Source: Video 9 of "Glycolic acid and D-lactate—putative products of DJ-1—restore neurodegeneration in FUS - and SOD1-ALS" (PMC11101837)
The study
The authors grow spinal motoneurons from iPS cells of ALS patients and healthy controls in microfluidic chambers, where axons grow through 900 µm microchannels away from the cell bodies. They test what glycolic acid (GA) and D-lactate (DL) do to axonal organelles.

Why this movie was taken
It compares SOD1 and TDP43 mutant axons, with and without treatment, to control axons after 21 days in culture. Rows, top to bottom: Ctrl Mock, SOD1 Mock, SOD1 + GA & DL, TDP43 Mock, TDP43 + GA & DL. Treatment was 1 mM of each compound for 24 h on both sides; mock is water. Left column: distal channel end; right column: proximal end. Each panel shows one microchannel, typically holding a bundle of 5–20 axons. Mitochondria are stained live with JC-1, shown as a red/green overlay: red means normal inner membrane potential, green deficient, yellow a moderate decrease. The printed clock runs from 0.3 to 119.7 s, about 0.6 s per frame in this file. Scale bar 10 µm.

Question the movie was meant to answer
How do the shape, movement and membrane potential of axonal mitochondria compare between genotypes, treatments and channel ends?

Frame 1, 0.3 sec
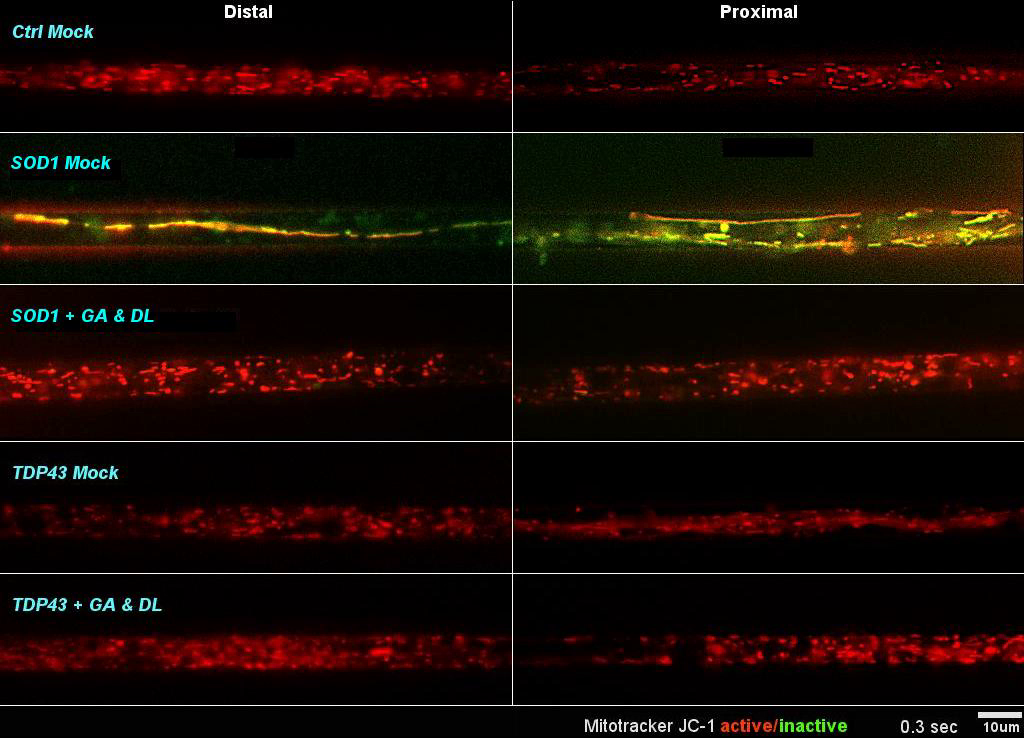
Each microchannel holds a bundle of human motoneuron axons whose mitochondria make ATP and buffer calcium far from the cell body. In healthy axons, kinesin carries some of them outward and dynein brings some back along microtubules, while many stay docked, and fission and fusion set their length. JC-1 accumulates in polarised matrix and forms aggregates there, while in weakly polarised mitochondria it stays monomeric, so the aggregate-to-monomer balance reports membrane potential. In HeLa cells lacking DJ-1, GA or DL restored this potential (PMC4133730); the movie asks whether they also help ALS axons.

Control axons hold many short, separate, polarised mitochondria at both channel ends. Untreated SOD1 axons differ sharply: mixed aggregate and monomer signal marks moderate depolarisation. Distally, sparse mitochondria form strands up to roughly 45 µm long with empty stretches between; proximally, one thin strand about 49 µm long lies among shorter rods and looks better polarised than they do. The strands may be hyperfused organelles or end-to-end chains; this resolution cannot say. The hazy monomer background could be leaked dye or stronger display gain. Treated SOD1 axons instead contain numerous polarised rods and dots, resembling control. TDP43 axons are polarised with or without treatment, so any defect here is not obviously in potential. Each condition is one channel, and transport cannot be judged yet.

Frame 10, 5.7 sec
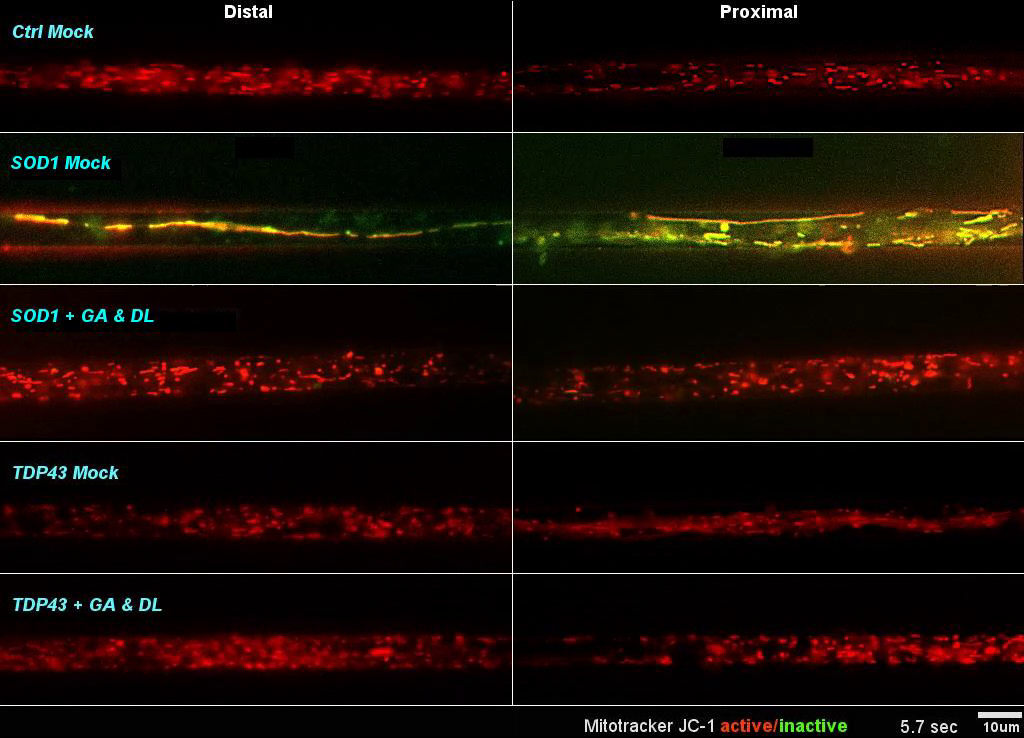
Control axons already show working long-range transport: within five seconds single rods travel a few micrometres in opposite directions, at roughly 0.5-1 µm/s, past neighbours that stay docked. Movement both ways in one bundle means kinesin and dynein are both active there.

Mitochondria in the untreated SOD1 axons stay almost entirely in place. The distal strands keep their positions, breaks and mixed JC-1 signal, and the long proximal strand shifts at either end by only about half a micrometre, too little to call transport. In treated SOD1 axons most rods and dots hold position, but a bright proximal rod slides about 2 µm away from the cell bodies, if the panel follows the channel layout, so the short mitochondria there are not all fixed.

TDP43 mitochondria hardly move. The clear exception is in the treated axons, where one proximal mitochondrion advances about 4 µm away from the cell bodies at close to 0.8 µm/s and enters a stretch that otherwise holds none. At least that axon still has an intact track and an active motor, probably kinesin. No condition visibly changes potential, as expected over so short a time.

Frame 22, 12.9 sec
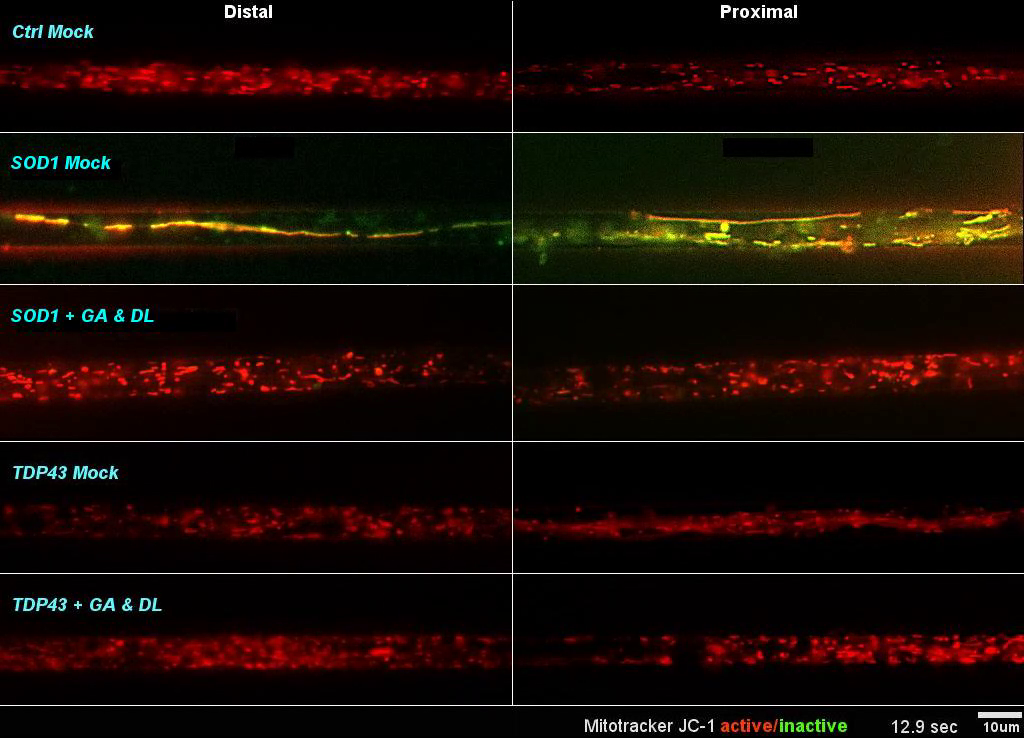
Untreated SOD1 mitochondria remain essentially anchored for another seven seconds. Mitochondria in cultured axons typically run at up to about 0.7 µm/s (PMC6128875), so a steadily moving one would cover several micrometres. Instead, the distal strands keep their positions and breaks, and the long proximal strand holds its trailing end while its far end shifts back by less than 1 µm, which fits a brief tug, slight bending or a focus change. Docking to the cytoskeleton, too little motor force for such long organelles, or a failing axon could each explain the stasis.

Control rods keep running in both directions at both ends, a few faster than 1 µm/s, so the culture itself permits fast transport. In treated SOD1 axons most mitochondria stay put, yet one proximal mitochondrion runs toward the cell bodies, if the panel follows the channel layout, while the bright rod keeps sliding the other way. Treatment has therefore not left these axons without traffic.

In treated TDP43 axons the travelling mitochondrion crosses the empty proximal stretch and leaves it on the far side by about 12 s, so axons do pass through there; other TDP43 mitochondria hold still. Mixed JC-1 signal remains dominant only in untreated SOD1 axons, indicating a lasting partial depolarisation rather than a brief flicker.

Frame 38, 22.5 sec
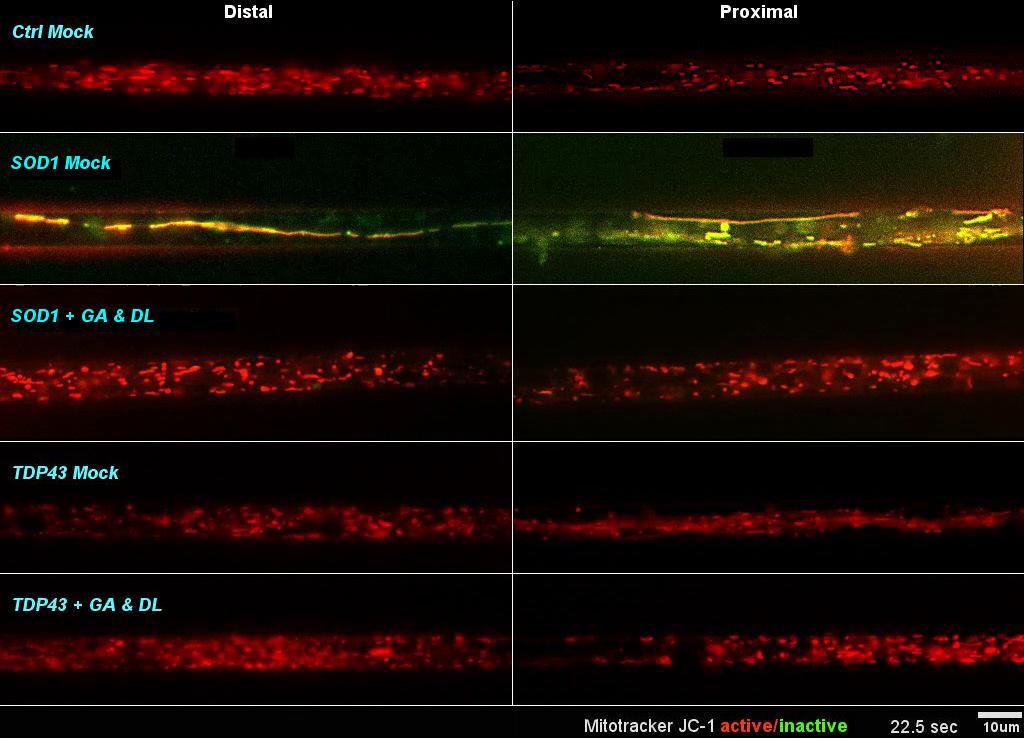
Most mitochondria in the untreated SOD1 axons remain anchored for another ten seconds. The long proximal strand shows no net travel: its trailing end reaches back by well under 1 µm, with a separate round body still lying behind it, and its far end barely moves. A flexible tail or slight focus change explains this. Distally the strands keep their positions and mixed JC-1 signal, but a small monomer-rich body creeps along the main strand, away from the cell bodies if the panel follows the channel layout, covering about 5 µm. This is probably a weakly polarised mitochondrion, so low potential does not always stop transport.

Treated SOD1 axons show directed runs among docked neighbours. Near their proximal end one mitochondrion continues toward the cell bodies and another starts moving away from them, while distally a rod begins to travel. Control rods keep running both ways.

In treated TDP43 axons the mitochondrion that crossed the empty proximal stretch pauses and then moves on. Nothing follows it into the gap, so traffic there is sparse rather than absent. The other TDP43 mitochondria stay in place, and potential is stable in every condition.

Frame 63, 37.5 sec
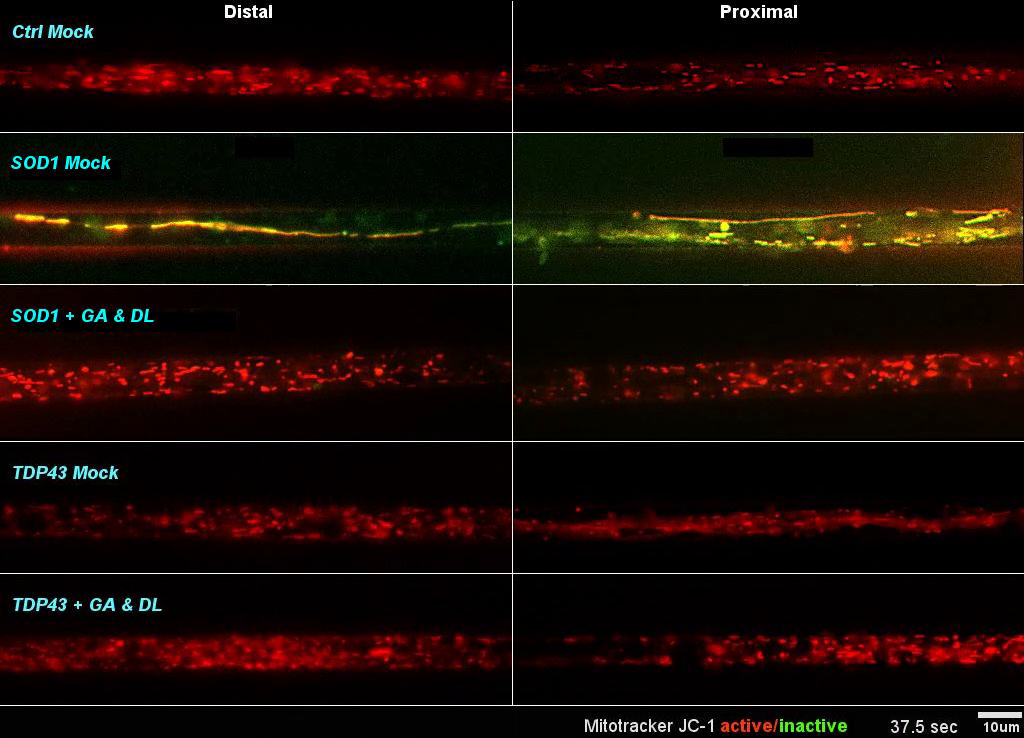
In the untreated SOD1 axons, the long proximal strand is now being stretched. From about 26 s its leading end advances nearly 4 µm, while its trailing end follows by less than 1 µm, so its length grows from about 49 to 52 µm. The front therefore probably feels motor pull while the rear is held by drag or a tether, putting the strand under tension. If the panel follows the channel layout, the pull is toward the cell bodies, suggesting dynein. Two overlapping organelles sliding apart would look similar. The small round body behind the trailing end was already separate and simply stays in place.

The distal strands remain anchored, while the small monomer-rich body slowly passes along the main one. Mixed JC-1 signal persists in these axons, so pulling goes with no visible recovery of potential.

Control axons carry much more traffic: one proximal rod covers about 20 µm toward the cell bodies in 15 s. Treated SOD1 axons also show runs, including a proximal rod that leaves the field away from the cell bodies at about 30 s and another that moves roughly 11 µm the same way. In treated TDP43 axons the single travelling mitochondrion continues away from the cell bodies beyond the empty stretch, while the rest stay docked.

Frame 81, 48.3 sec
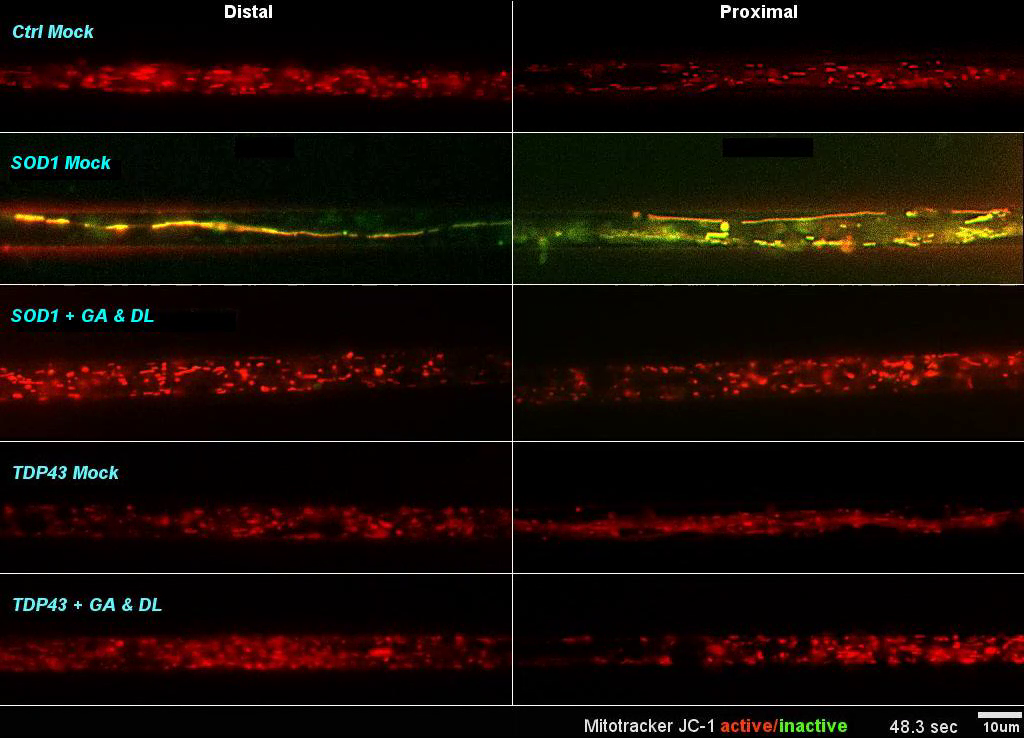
The long proximal strand in the untreated SOD1 axons now separates into two pieces. A gap opens near the bright round body from about 42-43 s and reaches 4 to 5 µm. The rear piece, about 17 µm long, stays put, while the front piece, about 32 µm long, advances about 2 µm. After the earlier stretching this fits motors pulling the front while the rear is tethered, until tension parts the link. In cultured cell lines, pulling on mitochondria can itself trigger Drp1-dependent fission (PMC10998583). A linked chain coming apart, or a connection stretched too thin to see, would look the same with JC-1. The gap exceeds the front's advance, so the free ends may also have recoiled.

Both pieces keep a more aggregate-rich signal than neighbouring mitochondria, so the split causes no visible depolarisation.

The distal strands remain anchored. Control rods continue directed runs both ways, the fastest at about 1.4 µm/s. Treated SOD1 axons carry a few runs among a docked majority, including one proximal mitochondrion heading toward the cell bodies and one entering the distal field. In treated TDP43 axons the lone runner slows as it goes on, and the stretch it crossed stays empty.

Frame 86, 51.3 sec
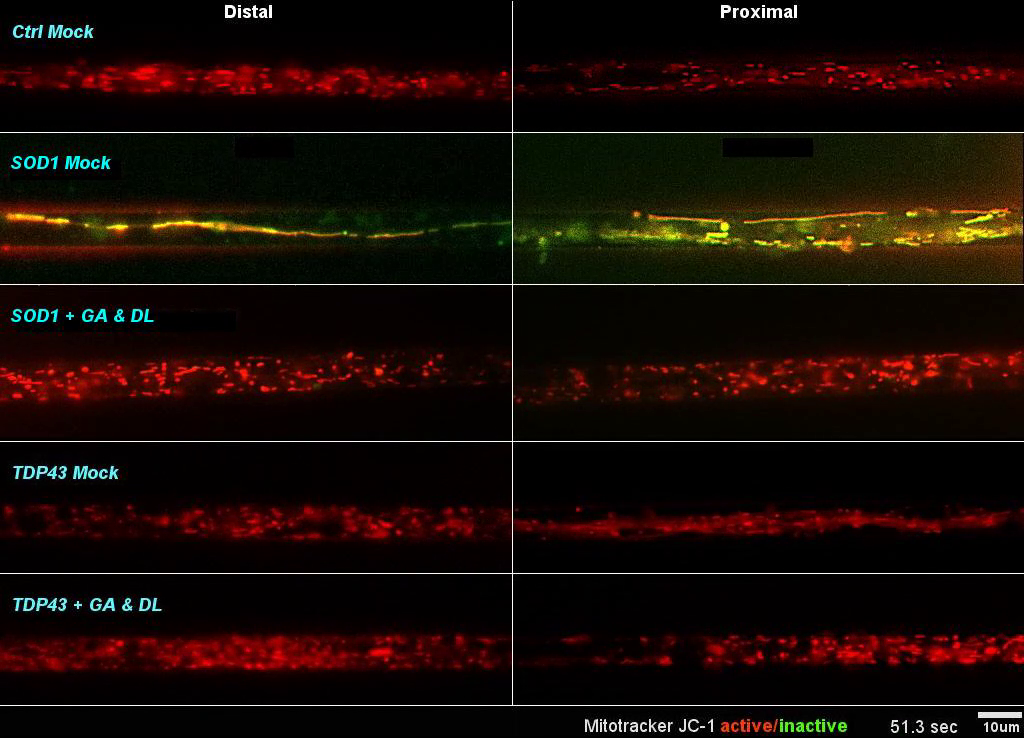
The two pieces of the long proximal strand in the untreated SOD1 axons stay apart and nearly stop for these three seconds. The gap is about 5 µm, while the front piece advances by no more than about 0.5 µm. A lasting gap favours a real separation over a brief loss of focus, although a very thin link could still escape detection. Losing the rear piece has not freed the front to run quickly, so its motors are probably paused or it has tethers of its own. Both pieces keep their aggregate-rich JC-1 signal.

At the distal end, a polarised body begins to protrude about 2 µm beyond the outermost strand, away from the cell bodies if the panel follows the channel layout. This may be a tip being pulled out or a second mitochondrion emerging from beside it. The other distal strands remain anchored.

Control rods travel on, one proximal rod covering about 4 µm in these three seconds, and treated SOD1 axons keep a few running mitochondria. TDP43 mitochondria hold their pattern apart from the lone mover in the treated axons. Potential is unchanged everywhere.

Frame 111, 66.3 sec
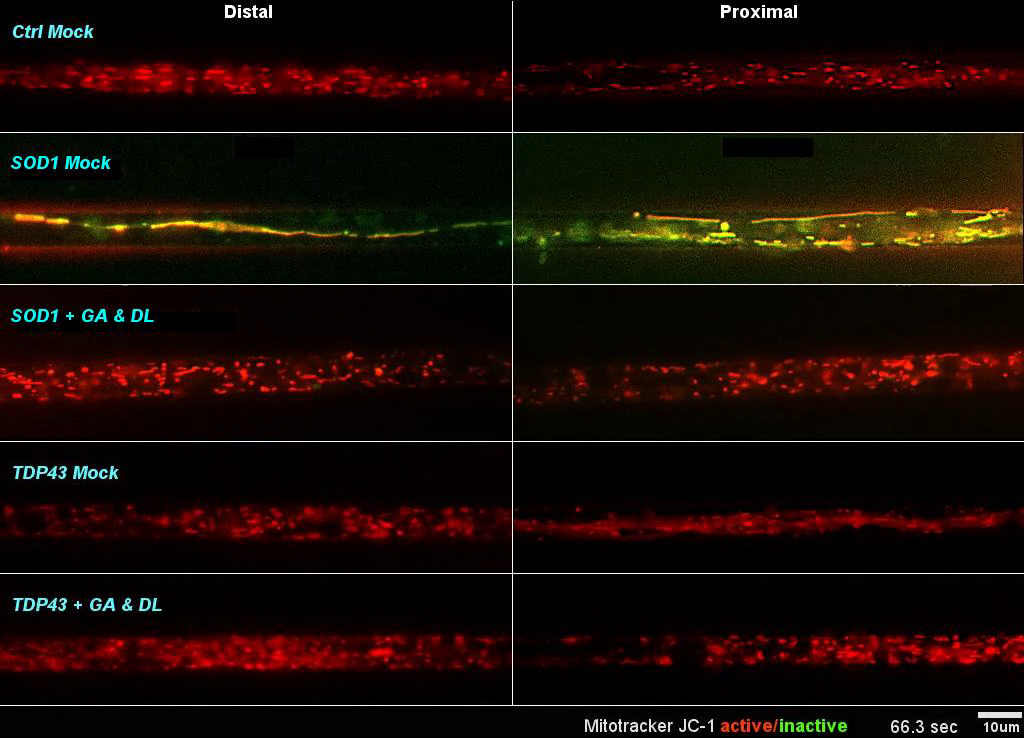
The front piece of the split strand in the untreated SOD1 axons resumes its slow movement toward the cell bodies, if the panel follows the channel layout. Both its ends advance about 2 µm while its length stays near 32-33 µm. The rear piece does not follow, so the gap widens to about 7 µm, which strengthens the case for a true separation. Averaging only 0.1-0.2 µm/s, the front piece is probably still pulled by motors against drag or tethers.

At the distal end, the polarised body that protruded from the outermost strand clears it by about 53 s and leaves the field at about 56 s, moving away from the cell bodies at nearly 1 µm/s. The strand ends where it did before, so a separate mitochondrion emerging from beside it, probably carried by kinesin, fits better than a piece pinched off. Near 64 s a small monomer-rich body also emerges from the main strand in the same direction. These axons can therefore still move short mitochondria while the long ones stay anchored.

Control traffic stays brisk, with one rod covering about 17 µm toward the cell bodies. In treated SOD1 axons two proximal mitochondria move the same way, and a distal rod reverses direction near 60 s, as happens when opposing motors exchange control. Treated TDP43's lone runner stops after about 30 µm. Potential is stable everywhere.

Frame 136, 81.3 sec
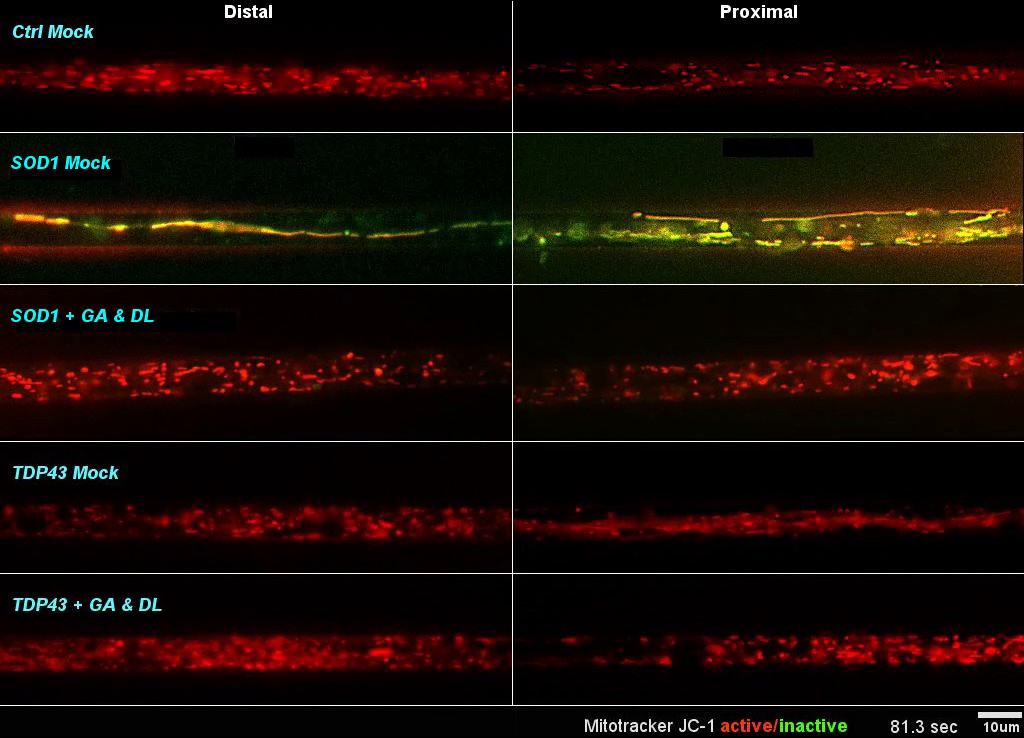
The front piece of the split strand in the untreated SOD1 axons keeps creeping toward the cell bodies, if the panel follows the channel layout. Its trailing end advances about 2 µm in 15 s, widening the gap to about 10 µm while the rear piece stays put. Its leading tip now reaches a short mitochondrion on its path, so the two look almost continuous. They may be touching, lying on neighbouring axons, or starting to fuse; JC-1 shows no matrix exchange that would decide this.

Short mitochondria in the same bundle move faster. Below the strand, a rod runs about 10 µm toward the cell bodies between about 70 and 77 s, at over 1 µm/s, then is lost behind a stationary rod, while a tiny monomer-rich body moves ahead of it. At the distal end, a small monomer-rich body crosses the gap beside the main strand, away from the cell bodies, and merges with the next mitochondrion at about 71 s. The long distal strands stay anchored, though the thick part of the main one begins to look broader.

Control rods keep running both ways. Treated SOD1 axons add a fast proximal run away from the cell bodies, from about 74 s, at roughly 1.3 µm/s. TDP43 mitochondria barely move, and no condition visibly changes potential.

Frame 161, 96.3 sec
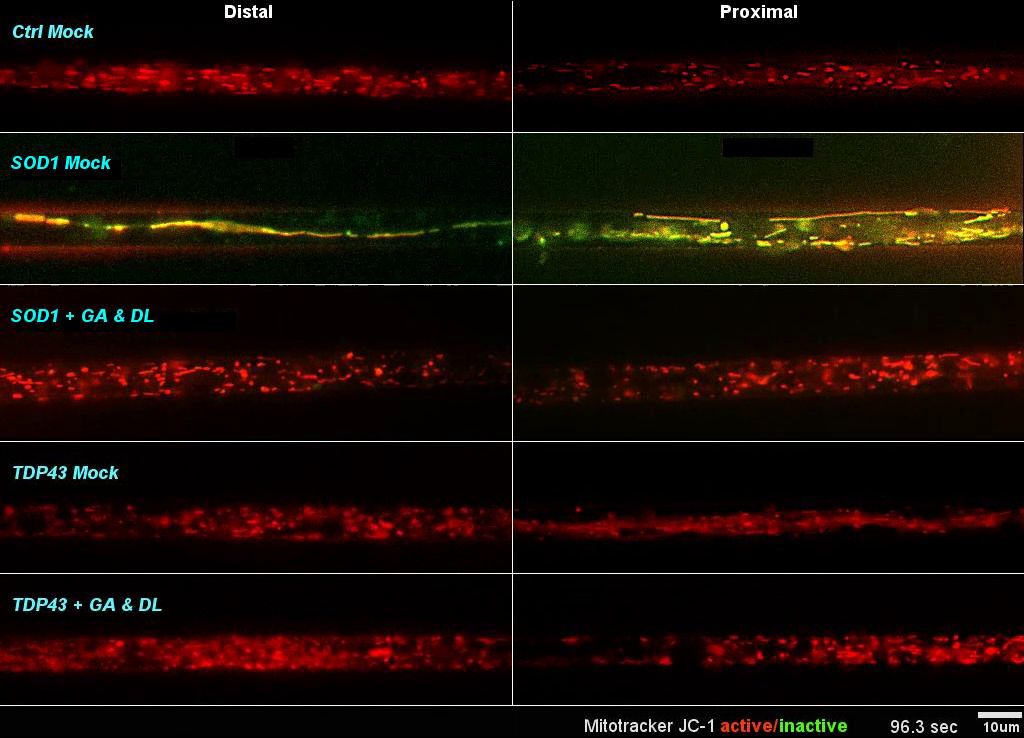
The front piece of the split strand in the untreated SOD1 axons stops creeping. Its trailing end advances about 2 µm until roughly 87 s, then holds, leaving a gap of about 11 µm to the stationary rear piece. It stalls just after its leading tip has come to overlap the short mitochondrion ahead, which is not pushed along. An obstacle, tethers or paused motors could each explain this, and overlap alone is no evidence of fusion. Both pieces keep their aggregate-rich signal.

Meanwhile a slender rod about 5 µm long, with mixed JC-1 signal, emerges from behind a stationary rod at about 84 s and travels roughly 10 µm toward the cell bodies at close to 1 µm/s, bending as it goes. It is probably the rod that vanished there earlier, and it shows that a partly depolarised mitochondrion can still be carried.

The long distal strands stay anchored, while the thick part of the main one widens further without losing total signal. Its thinner neighbours stay sharp, so local swelling, loosening of a bundle or a local change of depth is likelier than a field-wide loss of focus.

Treated SOD1 axons keep a long, fast proximal run away from the cell bodies, although most of their mitochondria are docked. Control traffic continues, and TDP43 bundles stay nearly still.

